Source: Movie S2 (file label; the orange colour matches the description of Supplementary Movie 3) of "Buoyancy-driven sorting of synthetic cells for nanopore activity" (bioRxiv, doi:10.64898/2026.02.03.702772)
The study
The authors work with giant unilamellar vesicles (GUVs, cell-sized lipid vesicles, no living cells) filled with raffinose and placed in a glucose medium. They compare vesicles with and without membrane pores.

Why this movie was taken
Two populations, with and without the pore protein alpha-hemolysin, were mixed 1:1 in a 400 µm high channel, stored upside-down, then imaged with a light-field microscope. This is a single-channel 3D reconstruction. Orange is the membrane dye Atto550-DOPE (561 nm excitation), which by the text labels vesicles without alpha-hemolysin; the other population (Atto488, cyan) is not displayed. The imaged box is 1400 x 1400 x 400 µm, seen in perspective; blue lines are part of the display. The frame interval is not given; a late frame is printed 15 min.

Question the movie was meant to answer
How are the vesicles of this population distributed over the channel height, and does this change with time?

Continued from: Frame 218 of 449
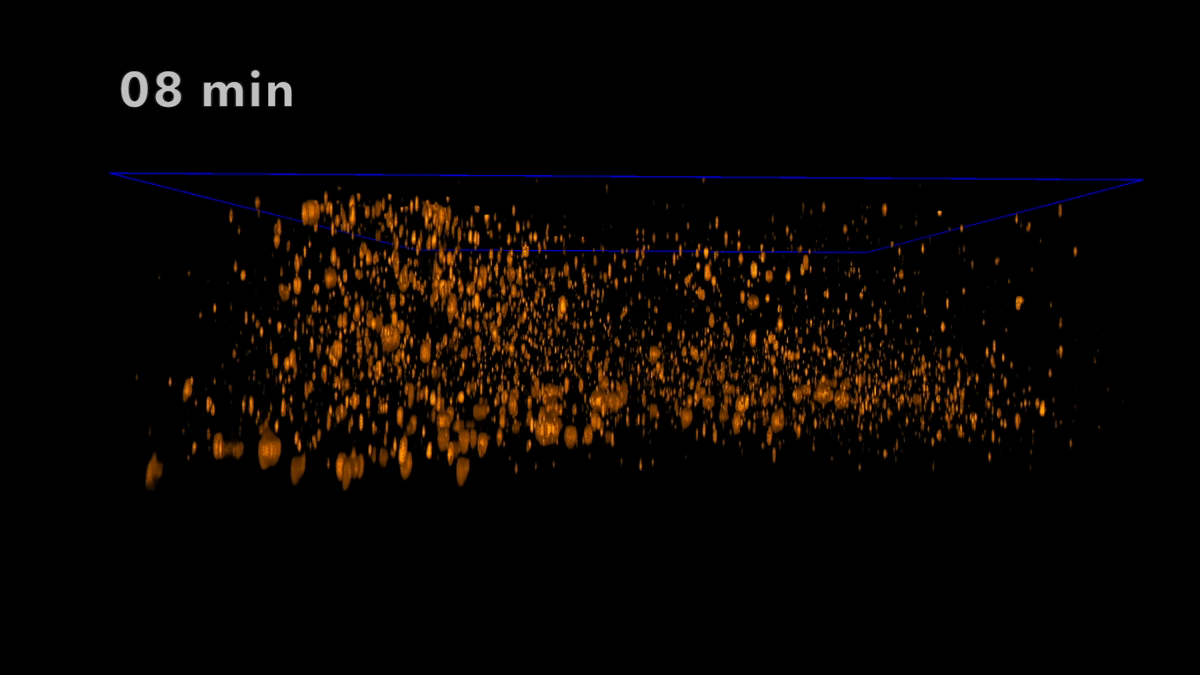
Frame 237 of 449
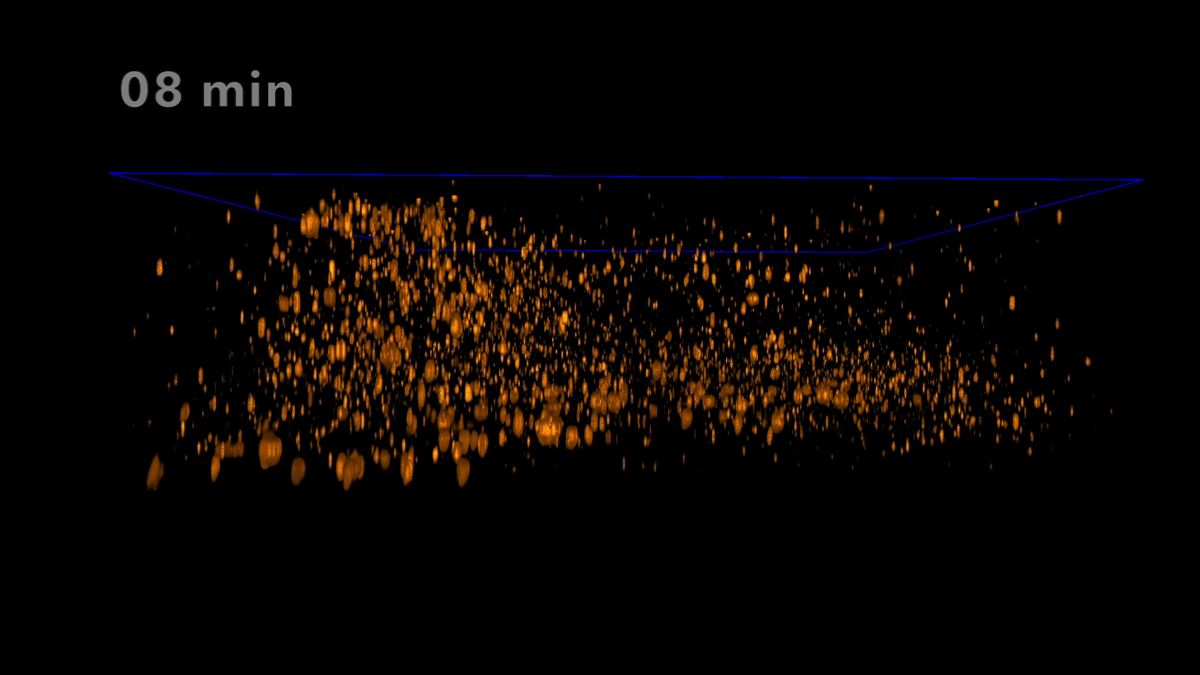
The pore-free vesicles keep sinking late in the eighth minute, so their membranes have still not visibly let the density excess run down. The late arrival and its smaller neighbour fall without pause, the neighbour again slightly farther. Well above them, the large vesicle that entered flat-topped rounds out as it clears the box edge, yet it covers less distance than several smaller vesicles in mid-channel. Drag or weak adhesion near the upper wall probably contributes, although perspective limits the comparison.

At the near-side floor, one vesicle slides down past a resting pair to a lower position, probably passing in front of it. The other large floor vesicles stay put and distinct.

A vesicle reappears near the side edge, about where the hovering one faded, and holds its height or rises very slightly. If it is the same one, it neither ruptured nor left for good, but probably drifts in and out of the box with little excess weight or a weak upward flow.

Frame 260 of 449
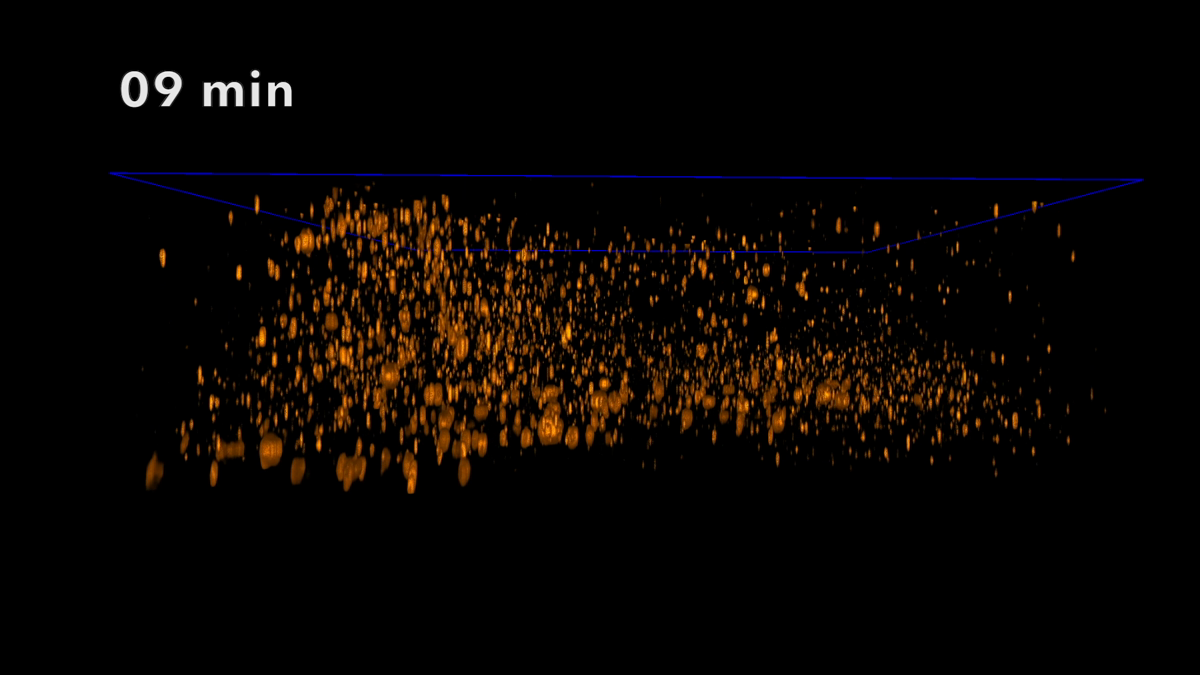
The pore-free vesicles on the crowded side are still sinking at about 9 min, so enough raffinose remains inside to outweigh the medium. The late arrival descends steadily, but a smaller vesicle above it covers somewhat more distance. The large vesicle that recently cleared the upper face now falls almost as far as the late arrival, with a smaller one beside it. Both large bodies have close or overlapping companions, so crowding, adhesion or unequal density may be masking the radius-squared rule.

Near the side edge, the hovering vesicle drifts slowly upward while the crowd falls. In the two-colour version of the recording it also carries the dye of the pore-bearing population, so it may belong to that population or have taken up its lipid, and may have lost its excess weight. A pore-population vesicle beside it rises in parallel, so a local upward flow probably contributes too.

At the floor, one large vesicle slides down against a resting neighbour and stops slightly lower, while other floor vesicles stay in place and distinct. Vesicles still enter below the upper face on the crowded side, so the population remains spread over the height.

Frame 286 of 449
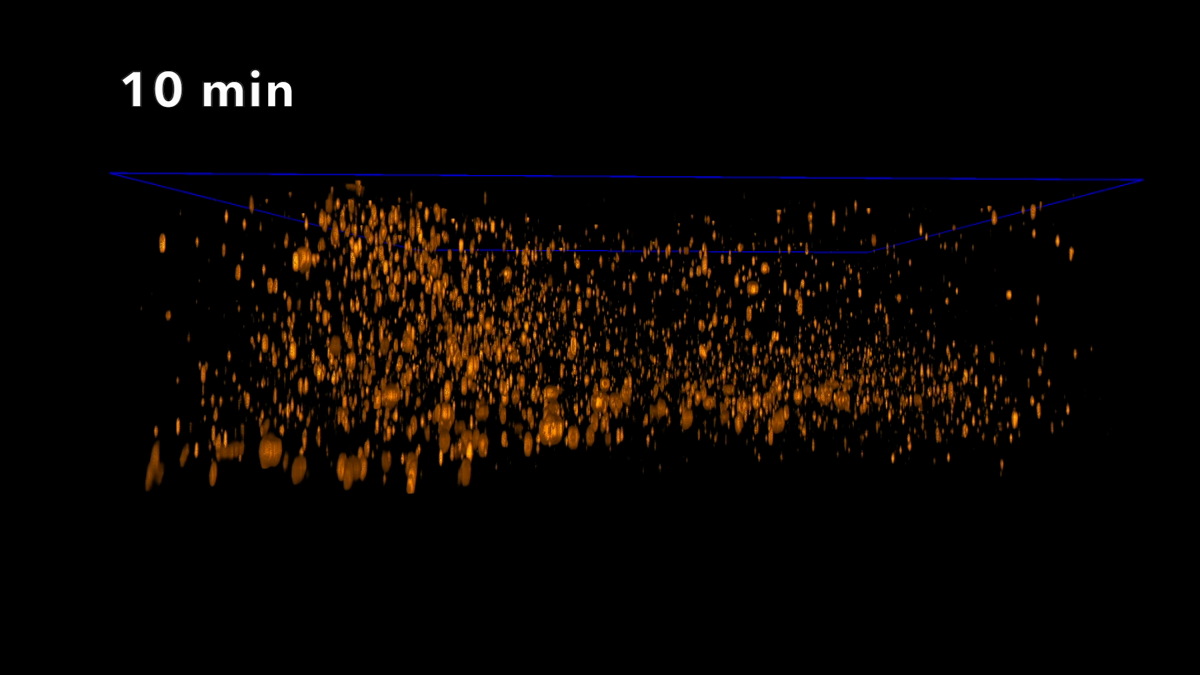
The pore-free vesicles on the crowded side are still sinking at about 10 min, so enough raffinose stays inside to outweigh the glucose medium. The late arrival and the large vesicle that cleared the upper face now fall by similar amounts, while a smaller one between them in height still gains on both. Part of that spread could be perspective, but this unequal pace has lasted, so vesicles probably differ in density excess or local crowding as well as radius.

Near the side edge, the hovering vesicle rises steadily while neighbours farther inside sink. Since it also carries the pore-bearing population's dye, its failure to sink may simply mean that its sugars have exchanged. A second, smaller vesicle appears below it and roughly holds its height; being small, it would sink slowly anyway. Local upward flow remains plausible but rests on little evidence from this population.

A broad body just above the floor cluster narrows, probably as overlapping vesicles separate, and moves down toward the resting stack. Other large floor vesicles stay put. Vesicles still occupy every height beneath the upper face, so clearance remains incomplete.

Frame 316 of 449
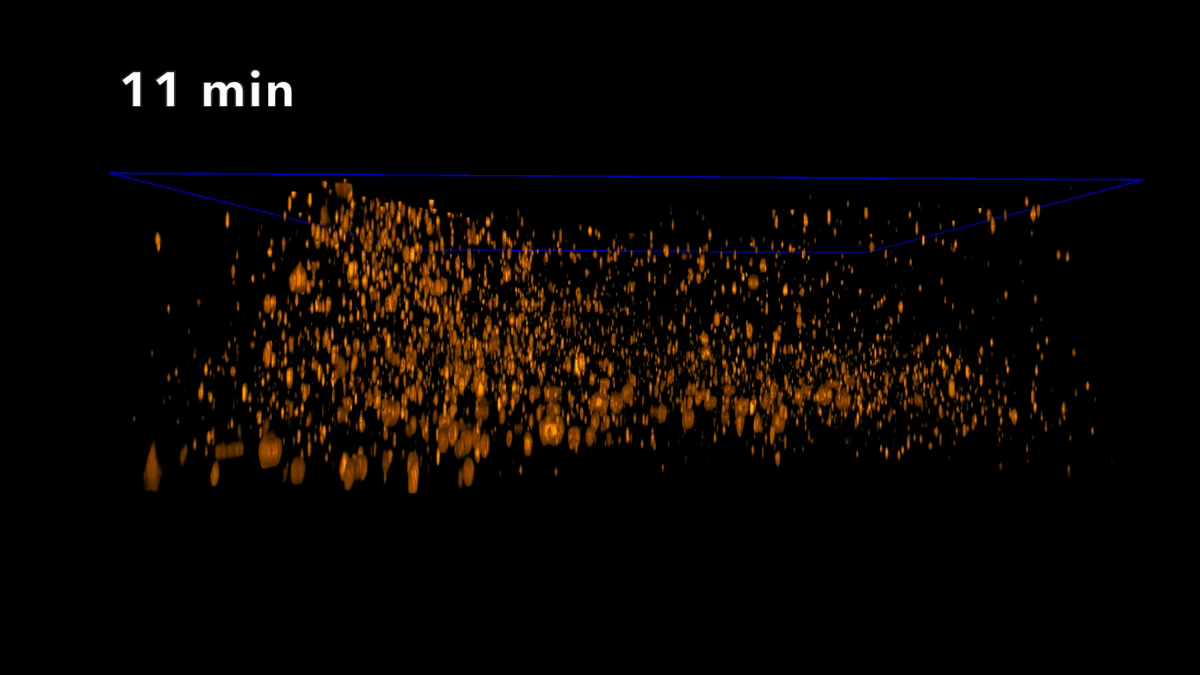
The pore-free vesicles are still sinking at about 11 min, so their membranes still hold back enough raffinose to keep the lumens heavier than the medium. On the crowded side, the large vesicle that cleared the upper face now falls somewhat farther than the late arrival below it, though the smaller one between them still matches or slightly outpaces it. The upper vesicle's outline also changes from broad and lobed to compact with a pointed top. A small companion overlapping or riding above it explains this better than a bilayer being pulled out of shape.

Near the side edge, the hovering vesicle stops rising and holds its height, while the small one below drifts slightly upward. Unsteady motion of this kind favours weak local flow over constant buoyancy.

The large floor vesicles stay in place and distinct. Vesicles still emerge under the upper face on the crowded side, so sedimentation has not emptied the upper channel there.

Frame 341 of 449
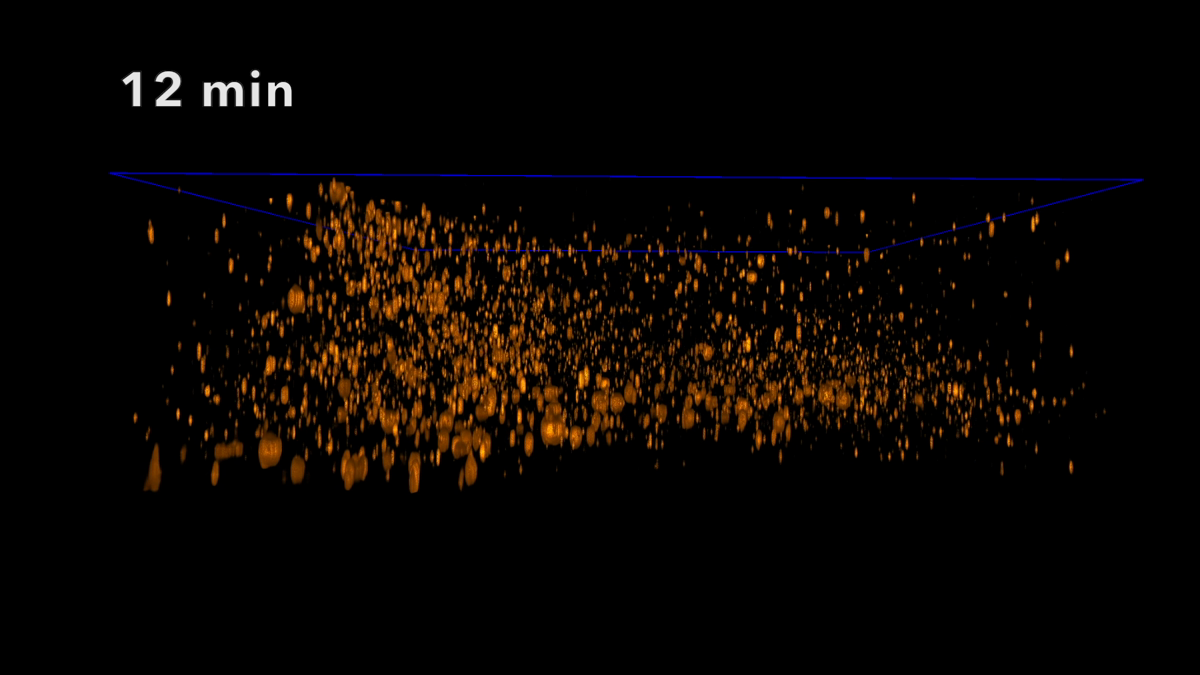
The late arrival followed since about 4 min reaches the floor layer on the crowded side: it slows progressively and comes almost to rest beside earlier members. Gradual braking at the bottom fits rising wall drag, not loss of sugar, because the large vesicle that cleared the upper face keeps falling at its unchanged pace. That vesicle's pointed top disappears and a smooth, rounded outline remains, supporting my reading that a small companion overlapped it or rode above it. A somewhat smaller vesicle well below falls slightly farther, so size still does not set the pace alone.

Near the side edge, the hovering vesicle and the small one below it both edge upward, consistent with a weak upward flow there. Large floor vesicles stay put. The outer fringe of the crowd beneath the upper face thins, perhaps a first sign of local clearing, although the upper face there remains populated.

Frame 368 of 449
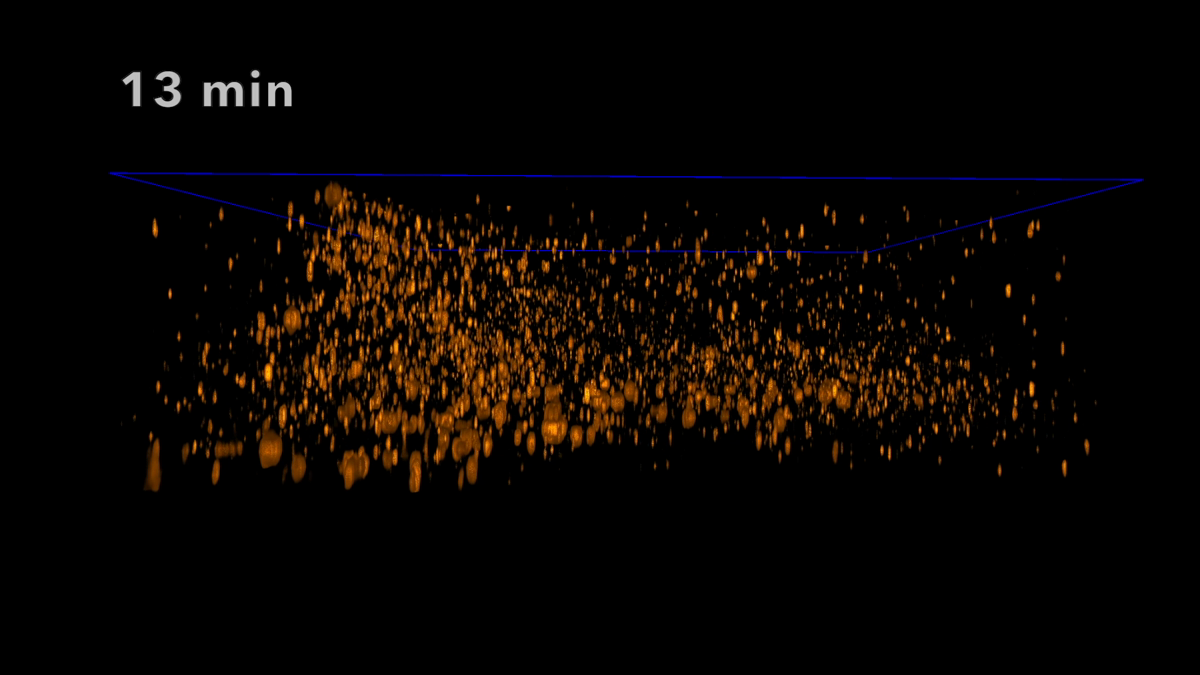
The pore-free vesicles on the crowded side are still sinking at about 13 min, so their membranes continue to hold a density excess. The late arrival that had slowed above the floor is now at rest in the bottom layer, so its stop was a landing. The large, smooth vesicle on the crowded side descends evenly throughout, and a different, fainter large one in the lower channel drops by about the same amount without braking. The smooth vesicle has kept nearly the same pace for about five minutes, which argues against steady loss of its raffinose.

Beneath the upper face, one more large vesicle emerges fully and changes from an irregular, clipped shape to a compact, rounded one, but moves only a little. Around it the crowd shifts downward and looks somewhat looser, so local clearing may be continuing, although late departures still arrive.

Near the side edge, the two non-sinking vesicles roughly hold height or creep upward, again unlike the falling crowd. The large floor vesicles stay in place and distinct.

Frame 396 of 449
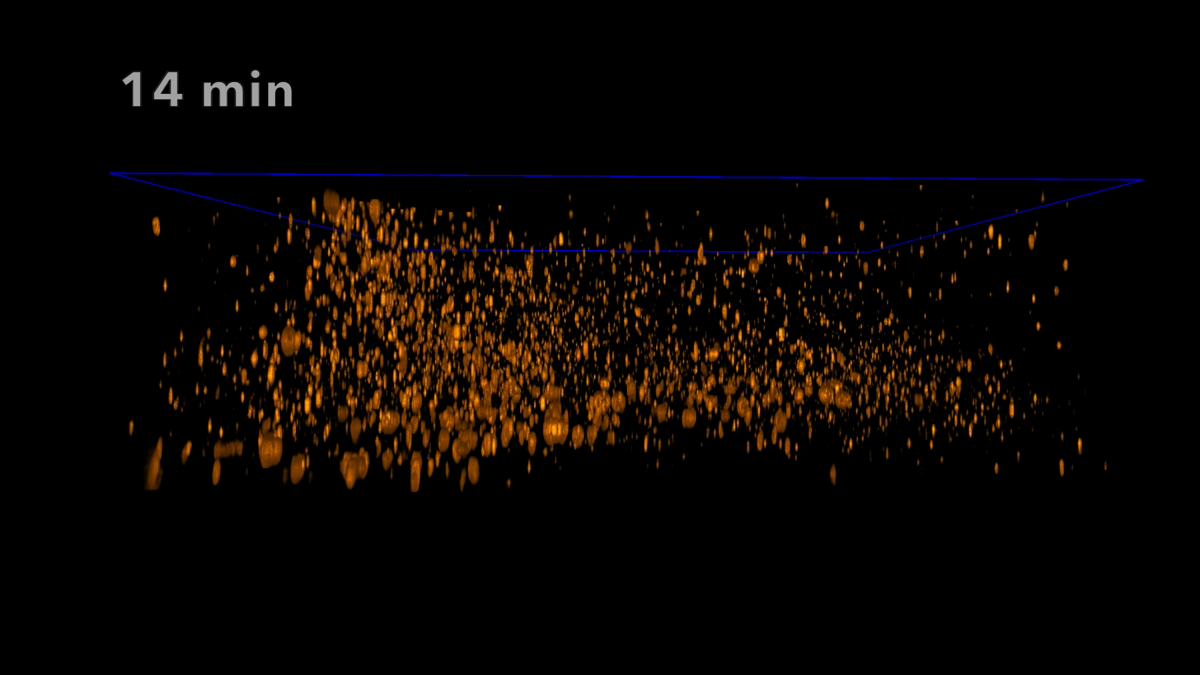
The pore-free vesicles are still sinking as the clock reaches 14 min, but a new motion joins in: late in this interval the whole crowd begins to drift inward, where it had hardly moved sideways for several minutes. Pore-bearing vesicles in the same volume shift with it at the same rate, so the fluid itself is moving, while the difference in sinking between the two populations persists. The excess weight is therefore retained and the flow is added to it; its cause is not visible here.

The large, smooth vesicle on the crowded side keeps falling without pause through the lower half of the channel, and the fainter large one above the floor layer falls nearly as far. Beneath the upper face, the recently rounded vesicle creeps down only slightly while a second large one emerges beside it, so late departures still resupply the crowd. Their slow start again suggests drag or weak adhesion near that wall.

Near the side edge, the larger hovering vesicle nearly holds its height and the small one below it rises a little. The large floor vesicles remain in place and distinct, with no visible fusion.

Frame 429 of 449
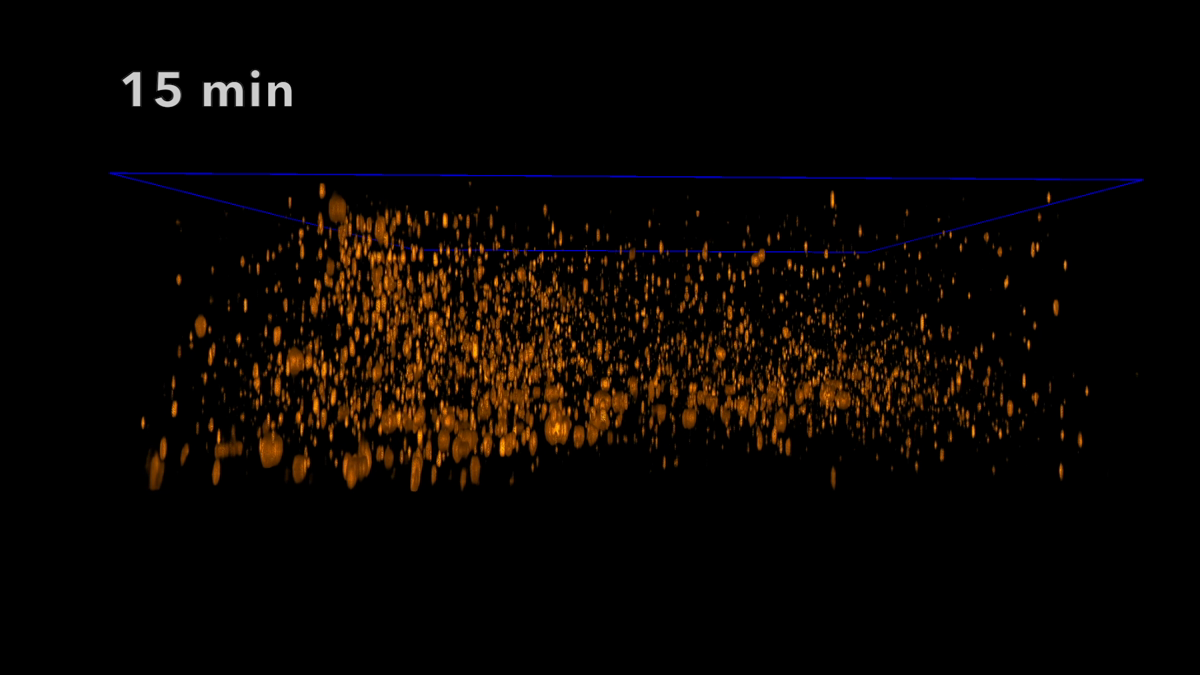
The crowd now drifts inward slightly faster than it sinks, as the clock reaches 15 min. Pore-bearing vesicles in the same volume drift inward equally fast but sink much less, so flow carries both populations sideways while the raffinose-filled lumens add the extra descent. On the crowded side, the large smooth vesicle descends without a pause. Beneath the upper face, the second of the two late departures moves clear and falls by a similar amount, while the first sinks only about a third as far. Two vesicles at nearly the same height thus leave at different rates, so general wall drag is not enough; individual adhesion, hindrance by neighbours or a smaller density contrast probably holds the first back.

Near the side edge, the larger hovering vesicle keeps its height, drifts inward and fades until barely detectable, while the small one below also moves inward and rises slightly. Another fairly large vesicle becomes distinct there and does not sink.

At the floor, the fainter large vesicle comes down onto a resting stack, so the bottom layer still grows. The other large floor vesicles stay in place and distinct, but much of the crowd remains suspended.

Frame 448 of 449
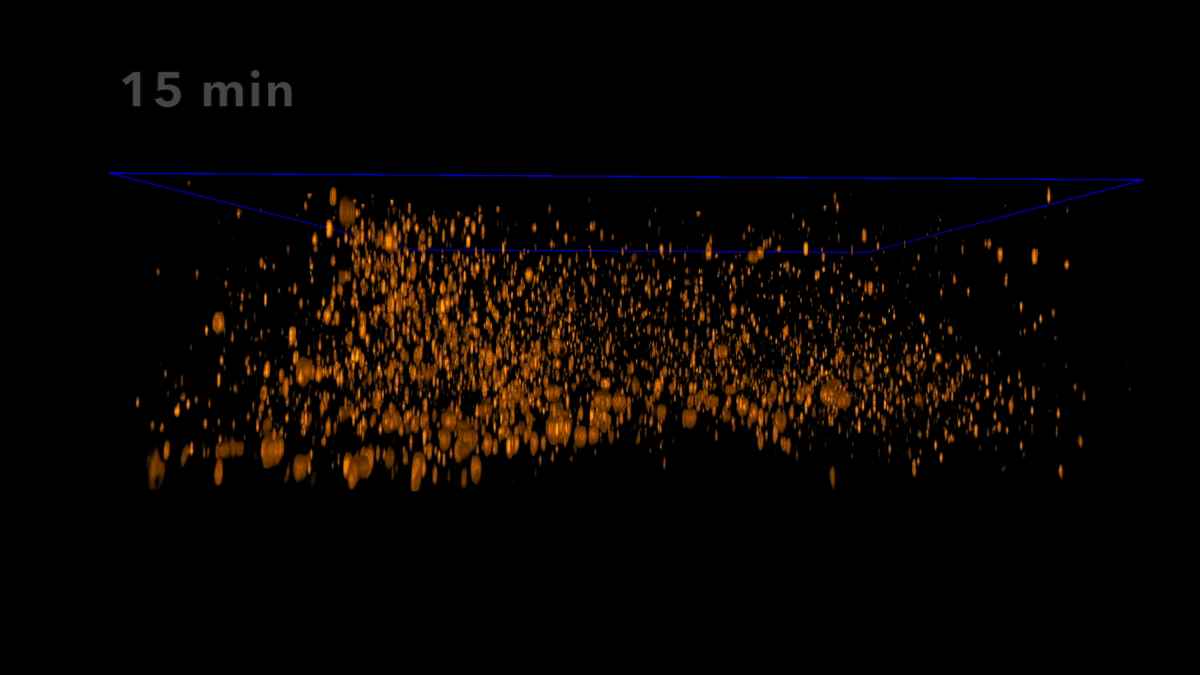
The pore-free vesicles on the crowded side are still sinking at the end of the movie, but the inward drift has become about twice as fast as their descent. The large smooth vesicle and the second late departure descend modestly, while the first again drops less, and all three shift inward. Near the side edge, the fairly large non-sinking vesicle moves inward farther still and rises slightly. The floor vesicles stay nearly put, as expected where adhesion or no-slip at the wall holds them. Pore-bearing vesicles share the drift, so it is a flow, either recirculation around the denser crowd or an outside disturbance. Because the crowd sank for minutes before with almost no sideways motion, its sinking alone does not readily explain the late onset.

After about 15 min, large vesicles line the floor. Small ones remain suspended mainly on the crowded side, while away from it most lie in the low band, as at the start. Settling is therefore real but incomplete; because the pore-bearing population is not displayed, this channel alone cannot show whether pores abolish it.

